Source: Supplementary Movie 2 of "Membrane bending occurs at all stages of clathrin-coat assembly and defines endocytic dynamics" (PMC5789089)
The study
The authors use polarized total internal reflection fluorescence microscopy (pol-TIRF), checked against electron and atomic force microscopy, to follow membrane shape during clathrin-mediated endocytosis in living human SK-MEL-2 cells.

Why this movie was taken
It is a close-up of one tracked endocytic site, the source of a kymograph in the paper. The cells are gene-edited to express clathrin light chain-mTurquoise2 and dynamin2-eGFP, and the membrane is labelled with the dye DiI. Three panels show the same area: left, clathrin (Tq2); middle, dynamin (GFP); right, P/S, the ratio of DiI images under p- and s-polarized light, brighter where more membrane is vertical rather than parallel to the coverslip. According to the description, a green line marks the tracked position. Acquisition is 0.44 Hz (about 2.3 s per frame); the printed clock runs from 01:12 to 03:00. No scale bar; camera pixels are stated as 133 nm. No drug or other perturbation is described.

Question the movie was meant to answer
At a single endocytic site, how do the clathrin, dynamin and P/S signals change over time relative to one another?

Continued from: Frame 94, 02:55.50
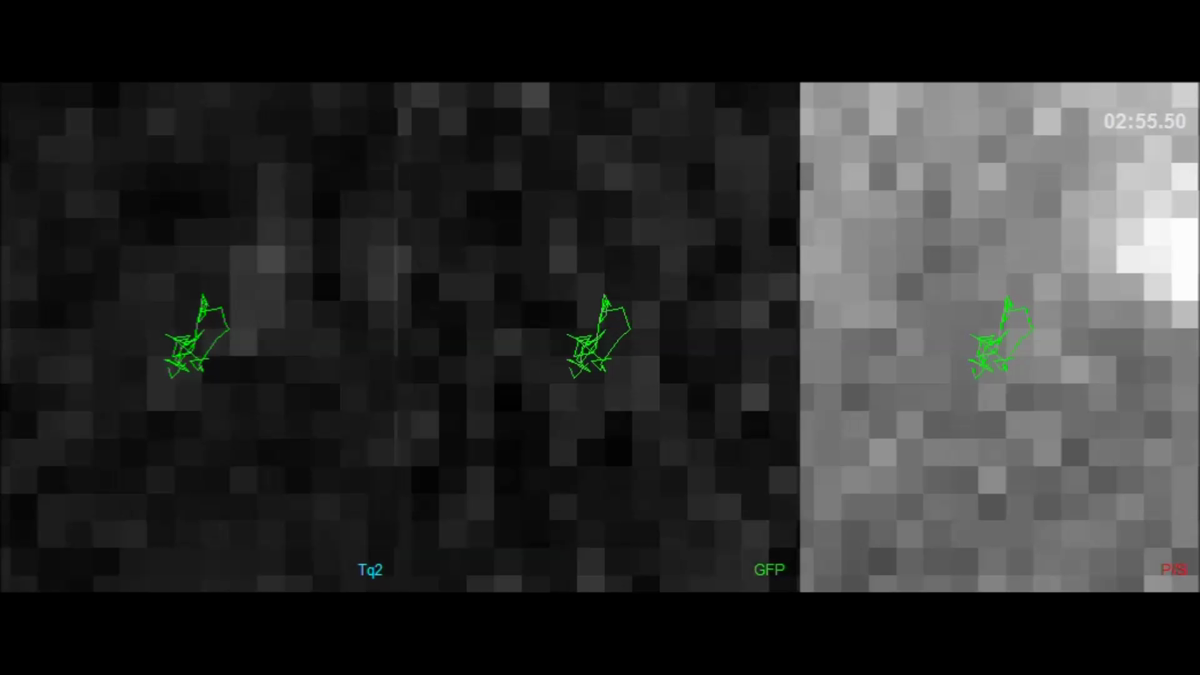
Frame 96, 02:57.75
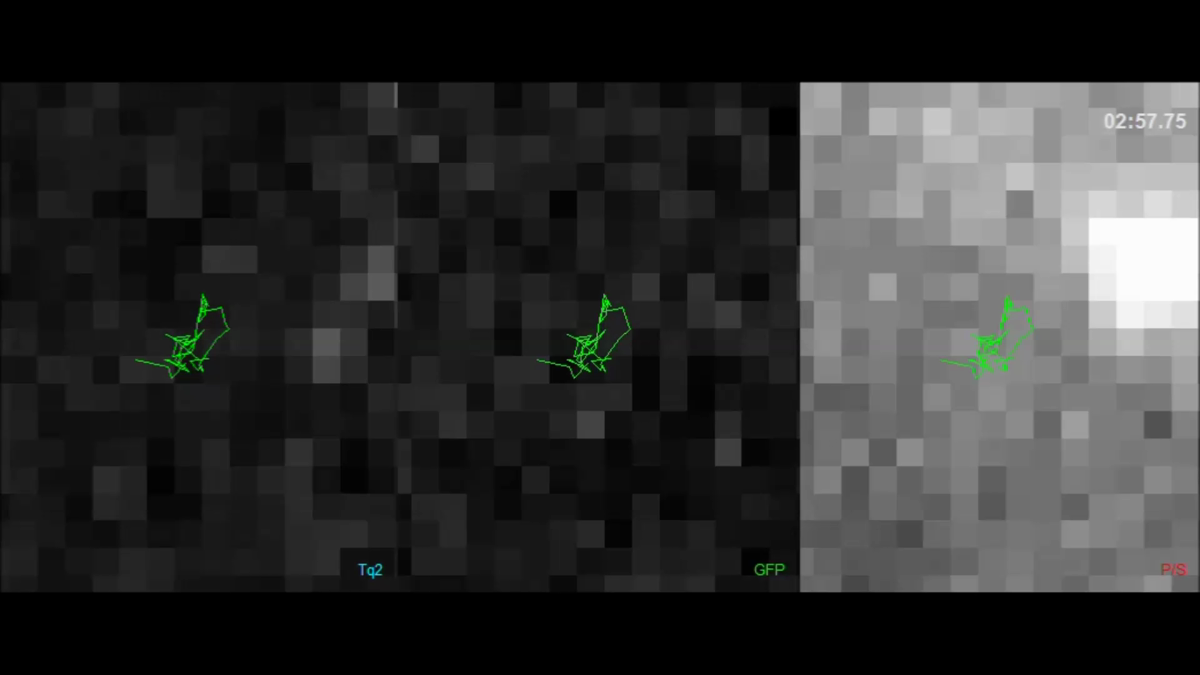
The tracked site stays dismantled: for a second consecutive time point clathrin and dynamin are at noise and P/S over the site matches the surrounding membrane, so a return of the coat looks less likely. The track's latest step goes more than a pixel beyond its usual wander with no coat beneath it, so it probably follows noise rather than a moving vesicle. Scission followed by delayed departure, or an aborted pit that flattened, still cannot be separated.

At the crop edge, the neighbouring membrane structure moves inward: its P/S centre shifts by about 0.25 µm in this step, filling a block about four pixels wide that saturates the display. The wider recording shows a compact, rounded body roughly 0.7 µm across with optical blur included, with clathrin weakening at its outer side and dynamin at noise. Movement of a compact body after dynamin loss favours a mobile DiI-bearing compartment or a large coated invagination pulling away over an extended fold or ruffle, though its breadth is too great for one ordinary pit.

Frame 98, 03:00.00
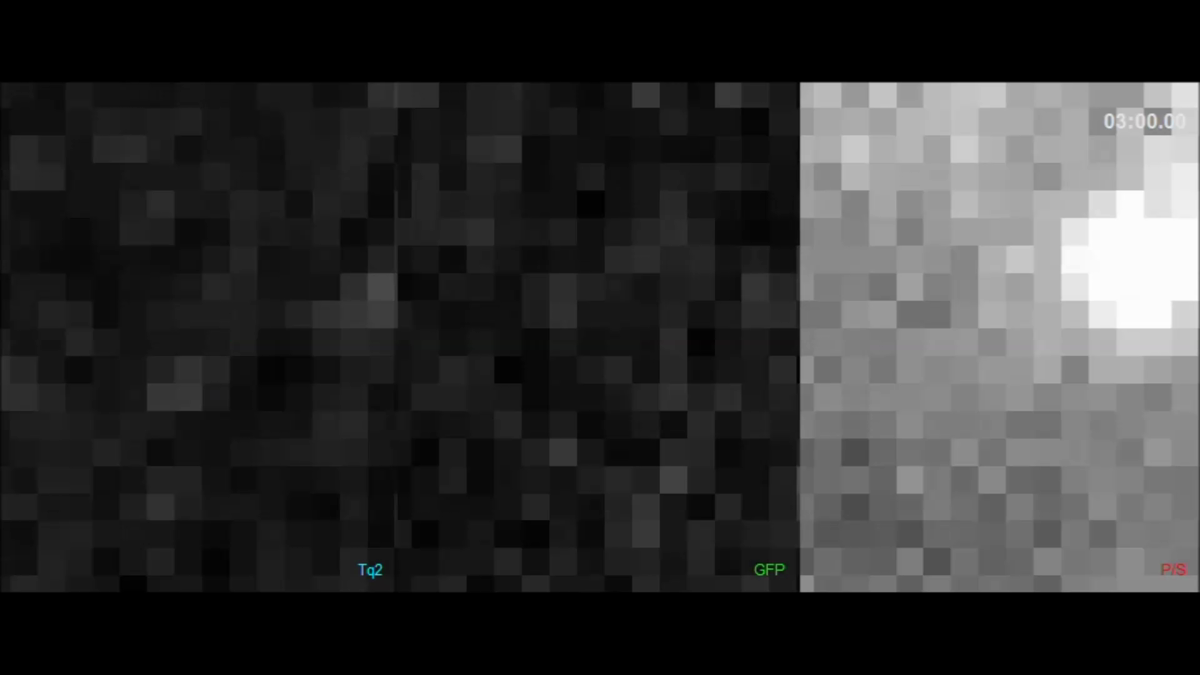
The tracked site remains dismantled for a third time point: P/S there blends into the neighbouring membrane and dynamin stays at noise. The track has ended. A dim clathrin patch about two pixels wide lies within a pixel or so of the old site, but similar patches appear elsewhere, so it is not evidence of a returning coat.

Over its lifetime, this site gained modest P/S within about 7 s of detectable clathrin. P/S was strongest near 02:06, whereas clathrin kept rising slowly and peaked near 02:26 and 02:40. Dynamin visited weakly from 01:39 and bound most persistently from 02:33 to about 02:40. Bending thus probably accompanied coat assembly and preceded sustained dynamin. Clathrin lingered about 13 s after that dynamin loss, so when, or whether, scission occurred stays unresolved.

At the crop edge, saturated P/S is now about five pixels tall with a weaker arm along the edge, but in the wider recording it remains a compact body that has moved in from the neighbouring site. Clathrin near it is weak and dynamin indistinct. A mobile membrane compartment or large invagination remains likelier than an extended ruffle or one ordinary pit.

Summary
In clathrin-mediated endocytosis, clathrin assembles on the plasma membrane, the membrane bends into a pit, and dynamin acts at the narrowing neck. P/S reports non-parallel membrane, so it indicates bending without resolving the pit. An older site carried clathrin, dynamin and raised P/S at 01:12. Its dynamin focus was lost by 01:16.50, and its clathrin and P/S followed by 01:25.50. At the tracked site, dim clathrin appeared by 01:14.25 and P/S rose from 01:21.00. P/S stepped up at 01:39.00 while clathrin stayed near a plateau, and was strongest at 02:06.00, then fell by about half by 02:15–02:17. Clathrin rose slowly and unevenly from about 01:50, with maxima at 02:26.25 and 02:39.75. Dynamin visited briefly from 01:39.00, more strongly from 02:17.25, and persisted from 02:33.00 to 02:39.75 while P/S rose again. At 02:42.00 dynamin and clathrin dropped together. Dynamin did not return, but clathrin recovered at 02:46.50 and was lost, with local P/S, only by 02:55.50. Scission with delayed departure is plausible, as is a vesicle leaving part of the coat behind. An aborted pit that flattened cannot be excluded.

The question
Partly answered. Clathrin was detected first (01:14.25), and P/S rose about 7 s later (01:21.00), convincingly by 01:25.50. The coat then held roughly half its later clathrin, so bending accompanied coat assembly and did not wait for a complete lattice. Some flat preassembly is not excluded: superresolution of fixed SK-MEL-2 cells suggests flat growth to about half the coat area before bending (PMC9929656). P/S peaked at 02:06.00, before the clathrin maxima and about 27 s before dynamin's sustained stay (02:33.00–02:39.75). Dynamin then left for good, and clathrin and P/S were lost later (02:55.50). The order of sustained dynamin relative to first bending is clear. The exact clathrin-to-P/S delay and the scission time are not, because single-frame noise is large, the background P/S varies and this is one site.

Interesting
First, dynamin visited before its sustained stay: weakly at 01:39.00 and 01:45.75, clearly at 02:17.25 and 02:26.25–02:28.50. Similar low-level flickering before the final burst is reported in other cells (PMC3323523). It may bind the coat, or leave an incomplete collar. I am confident in the later visits and moderately so in the earlier ones. Faster imaging and molecule counting would test this.

Second, P/S was highest around 02:06 and then fell while clathrin and dynamin went on rising. The pit may have partly relaxed, or its walls may have contributed less as its shape or height changed. The fall is clear over several time points; its cause is not. Aligned averages over many sites and correlative electron microscopy would show whether it is general.

Third, clathrin outlasted the main dynamin focus at both sites, by about 9 s at the older one and 13 s at the tracked one. A vesicle may linger before uncoating, dynamin may release an uncut pit, or a vesicle may leave some coat behind. The older site's identity is uncertain and it regained faint dynamin at 01:21.00. A pH-pulse scission assay with labelled auxilin or GAK would separate these.

Fourth, the saturated P/S at the crop edge is, in the wider recording of the same cell, a compact body over a neighbouring coated site. Dynamin there was lost between 02:48.75 and 02:55.50, and the body then moved about 0.5 µm inward by 03:04.50. A mobile DiI-bearing compartment or large invagination is likelier than a ruffle, with moderate confidence. Actin labelling and correlative electron microscopy would identify it.

